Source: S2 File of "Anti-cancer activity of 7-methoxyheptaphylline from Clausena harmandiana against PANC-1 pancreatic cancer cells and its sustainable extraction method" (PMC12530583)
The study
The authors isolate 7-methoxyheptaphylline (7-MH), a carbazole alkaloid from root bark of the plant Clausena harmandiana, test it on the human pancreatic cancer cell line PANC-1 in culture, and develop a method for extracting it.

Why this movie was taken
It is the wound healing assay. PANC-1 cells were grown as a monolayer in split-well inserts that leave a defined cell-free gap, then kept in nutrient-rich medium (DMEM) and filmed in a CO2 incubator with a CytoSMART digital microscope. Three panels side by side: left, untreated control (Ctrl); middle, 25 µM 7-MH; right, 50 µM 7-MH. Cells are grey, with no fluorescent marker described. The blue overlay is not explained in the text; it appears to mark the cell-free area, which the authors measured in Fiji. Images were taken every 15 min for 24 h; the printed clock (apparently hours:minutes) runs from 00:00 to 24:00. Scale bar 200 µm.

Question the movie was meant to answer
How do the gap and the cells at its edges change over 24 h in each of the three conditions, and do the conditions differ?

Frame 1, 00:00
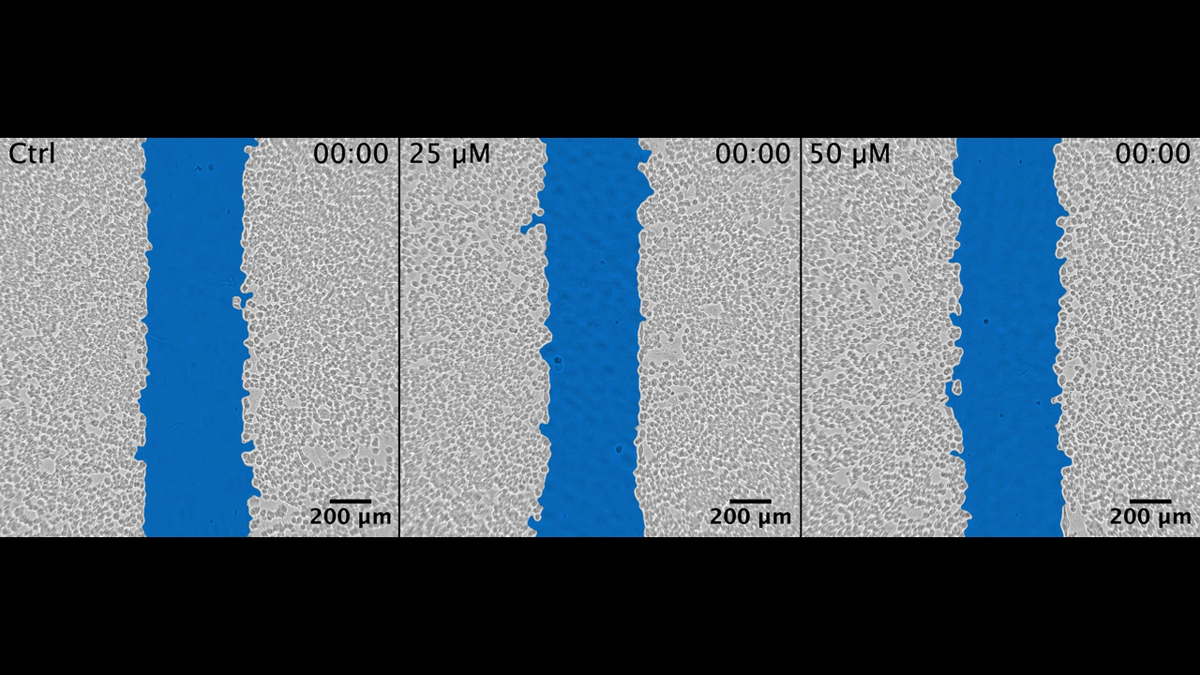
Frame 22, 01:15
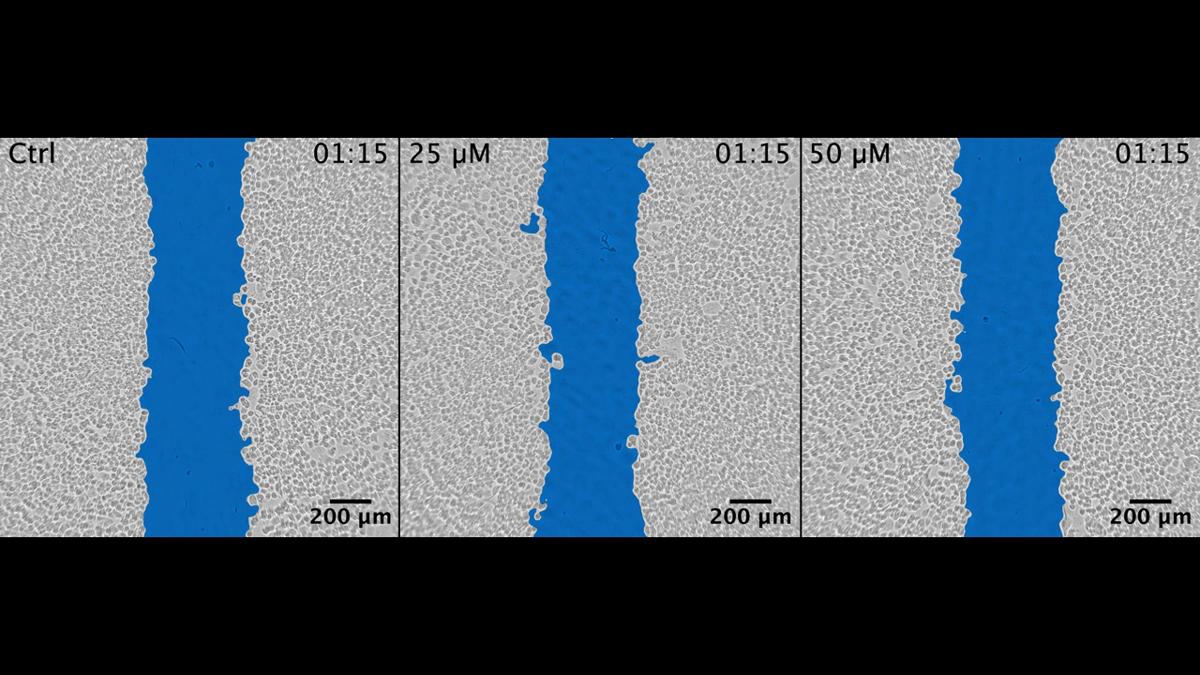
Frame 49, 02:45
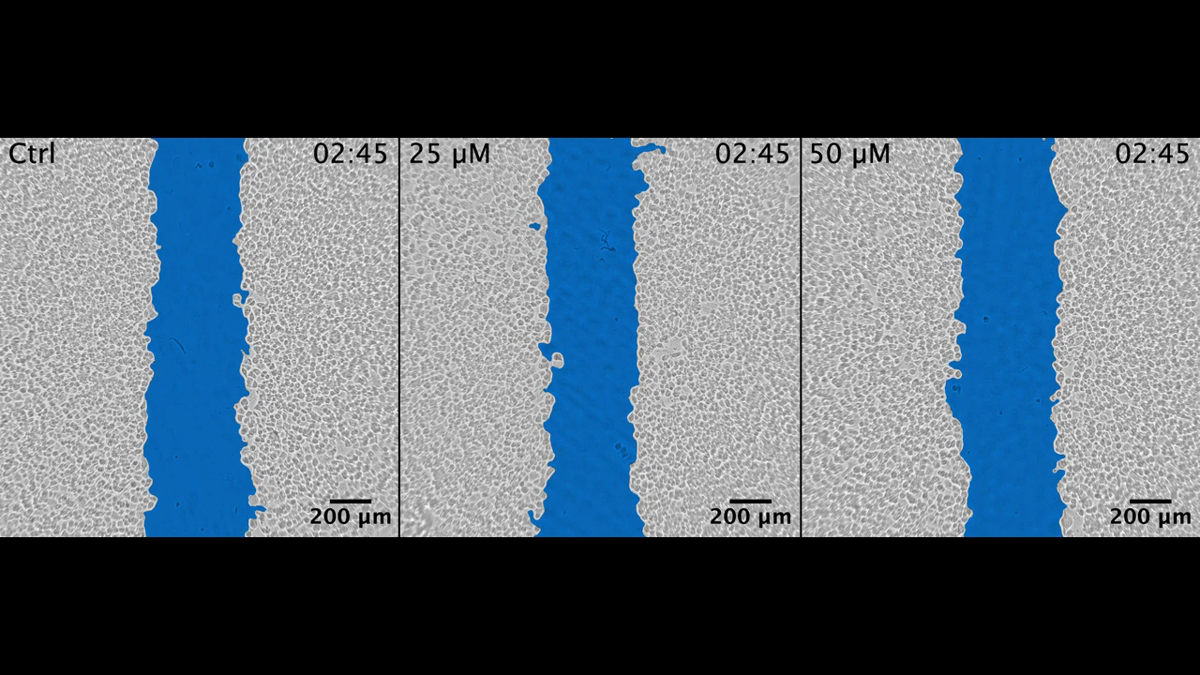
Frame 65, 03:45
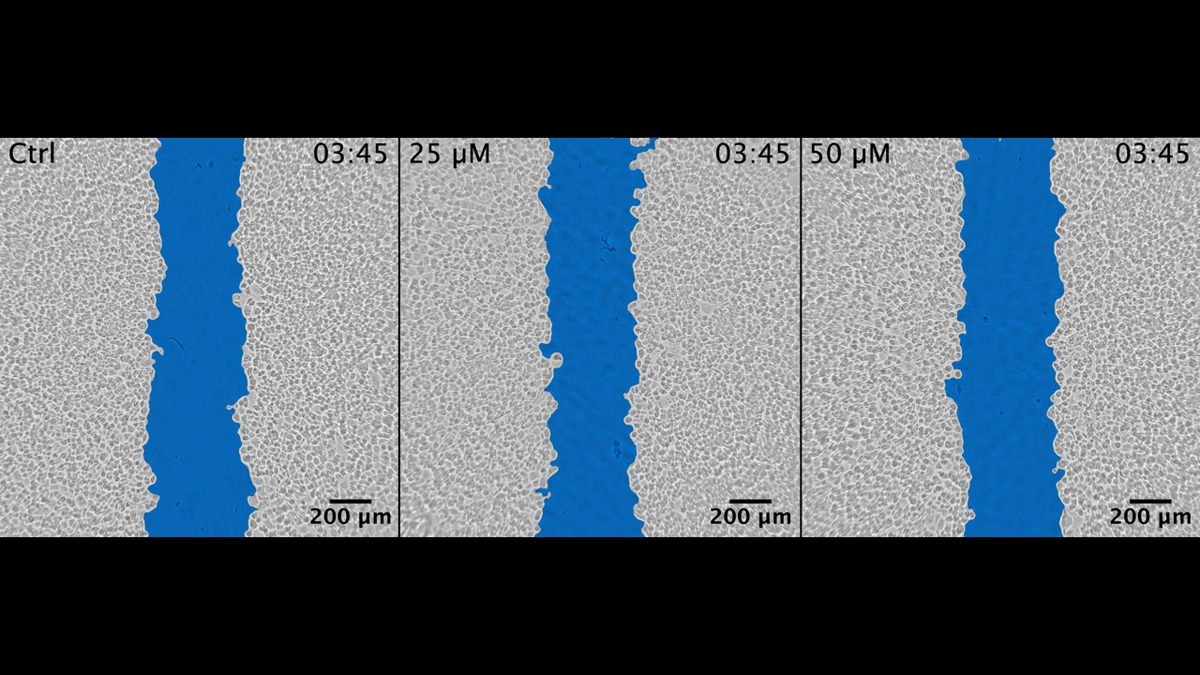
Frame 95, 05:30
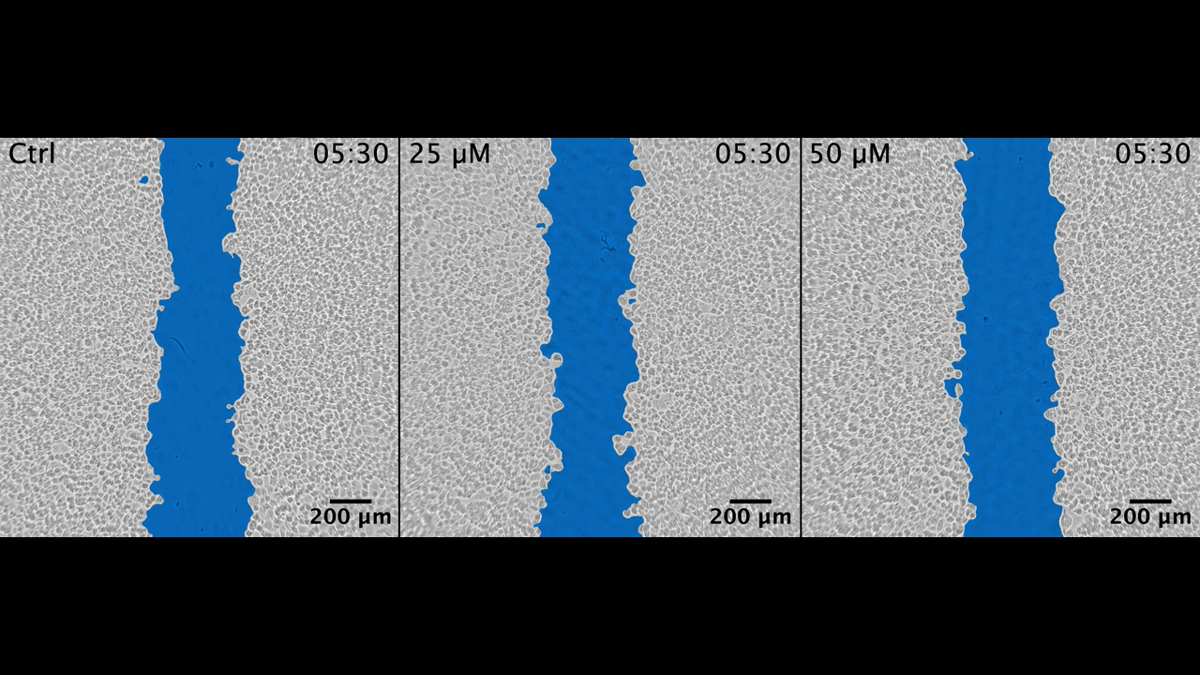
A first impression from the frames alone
A border defect that sealed early reopens at the same place about 9 h later and grows into the largest late crack. Seen: at 00:00-02:45 the left sheet has a small bare pocket beside its upper front, and it is closed by about 03:45. From about 13:15-13:30 a pocket opens at nearly the same height and depth (within roughly a few cell diameters on the contact sheets). It closes briefly around 15:30, is back by 16:15, and by 20:00-24:00 extends inward as a branched diagonal opening. The notes treat these as separate pockets. Inference: the sealed seam may have stayed mechanically weak (thin junctions, low density or poor substrate grip), so the sheet later parts along an old scar when cohesion or spreading falls. If so, the late fraying would be set by initial defects as well as by dose. One site could still be coincidence.

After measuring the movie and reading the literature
Late hole opens where an early notch healed
In a drug-treated sheet of pancreatic cancer cells, a hole opens at about 13 h over the same spot of the dish where an early notch had healed, but cell tracking suggests mostly different cells surround it, so this site does not show that a healed seam stays weak.

What the tests could not do comes first: there is one field per dose, no stain for junctions or coating and no cell label, so cause is untested. One result also went against my reading, at a second site described below.

The first reader saw a notch in the left 25 µM sheet heal and a hole appear later at nearly the same spot. Both are real. The notch becomes an enclosed pocket at 1 h and shrinks from 279 to 40 px by 3.25 h; a new pocket opens at 13.25 h. With negligible drift from 2 h, the new pocket starts entirely inside the old dish footprint, 28 of 28 px.

The story needs correcting. A smooth wedge remains and a pocket is marked again at 5.5 and 6 h, so unbroken cells cover the site only from about 6.25 to 13 h. The pocket does not close at 15:30, and the final branched opening is a group of separate holes.

Do the same contacts part? At this site, probably not. The front advances and the seam material moves with it. Only 1-2 of 36 tracks from the seam end at the late hole, against 25-30 of 36 when the method follows a pocket that is plainly visible for 4.5 h. The seam ends 10-13 px, about 50-65 µm, gapward of the hole. Patch tracks over 10 h are strong evidence, not proof.

A second site on the same border cuts the other way. Material from an early bay at the bottom ends 1-2 px from a pocket born at 20.75 h; only 2 of 138 random seeds do as well. But it is 1 of 5 early sites tracked, its backward tracks miss by about 5 px, and cells there hardly moved, so dish and cells cannot be separated. Overlap of early and late footprints is p = 0.013 on this border and about 0.04 pooled without the chosen site, while random placement puts one of 11 late holes this near in 25% of trials. Site memory is possible, about 20%.

The ordinary account fits best: small holes multiply near the front late in both treated panels and little in control. The overlay marks only holes near the gap, so 'largest crack' is partly a property of the mask.

The paper reports gap area, not holes, though Fig 4A shows both. Separately, the movie's control gap is 39.6% open at 24 h while Fig 4B plots about 7%; a shift of about 35 points nearly reproduces all three end values. Cracks between cells near free edges are known (PMC11525174).

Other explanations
1. Dish-fixed weak spot crossed by different cells and later uncovered: about 15%. For: 28/28 px initial dish overlap at the index site; pooled overlap without it p about 0.04. Against: few sites, 50 µM left and 25 µM right show no excess, no substrate readout, cells held the spot for about 7 h. 
2. Weak healed seam parting (first reader): about 15%. For: the index site was unstable (marked at 1-3.25 h and 5.5-6 h); and at a second site, lower left of 25 µM, material from an early bay at (129,376) ends 1-2 px from a pocket born at 20.75 h at (133,374), whereas only 2 of 138 random border seeds come within 2 px of any late birth. Against: at the index site seam material is 10-13 px away; of 5 early sites tracked on this border only 1 reaches a late birth within 9 px. At site 2 only 12-18 of 25 tracks survived (panel bottom), backward tracks miss by about 5 px, the bay was an open edge notch whose blue persists to about 9 h, and cells moved so little there that dish and material frames cannot be told apart. With five sites tried, one hit is roughly a 7% chance event (my arithmetic). 
3. Mask artefact: about 5%. The overlay flickers (marked at 5.5 and 6 h, not 5.75 h) and omits interior bare areas, but grey images show real cell-free spaces by 17-24 h. 
4. Sparse region: about 3% alone. Nucleus-like blob density in this row bin is the lowest or tied lowest of the 25 µM left border at 0, 2 and 6 h (17.5-19.2 per 1000 px), not at 12.75 h.

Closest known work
Nearest opened: PMC11525174 (passages): stretched or contracting MDCK monolayers crack at cell-cell junctions, most cracks under stretch first at free edges. Same: a cohesive sheet parts between cells, often near an edge. Differs: imposed stretch or calyculin, suspended sheets; no healed-then-reopened site in the passages read. 
PMC12530583 (source, opened): same movie, gap area only. 
PMC13469578 (passages): model of spontaneous holes that close or persist, citing MDCK on soft gels. Differs: no drug, no memory of earlier holes in the passages read. 
PMC3167843 (passages): sheet retracts over many cell diameters after denudation; no reopening in the passages read. 
PMC6110746, PMC6767265, PMC13256403: not opened, abstracts only. 
A search for same-site reopening found nothing matching. Left as new: only the possible site memory, unproven.

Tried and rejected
Dense optical flow gave an implausible 1.5 px mean absolute displacement per step and was dropped; patch tracking replaced it. The first pocket map counted the pinched upper gap as a pocket, so its p-values were discarded and redone. 'The treated sheets were patchier at 0 h' was my impression and is withdrawn: low-texture area at 0 h is 0.65% control, 0.89% at 25 µM, 0.37% at 50 µM; a stricter threshold found almost nothing and is uninformative. The density explanation is weak. Stage drift excluded from 2 h on. Each time point is held about 4 frames, harmless.

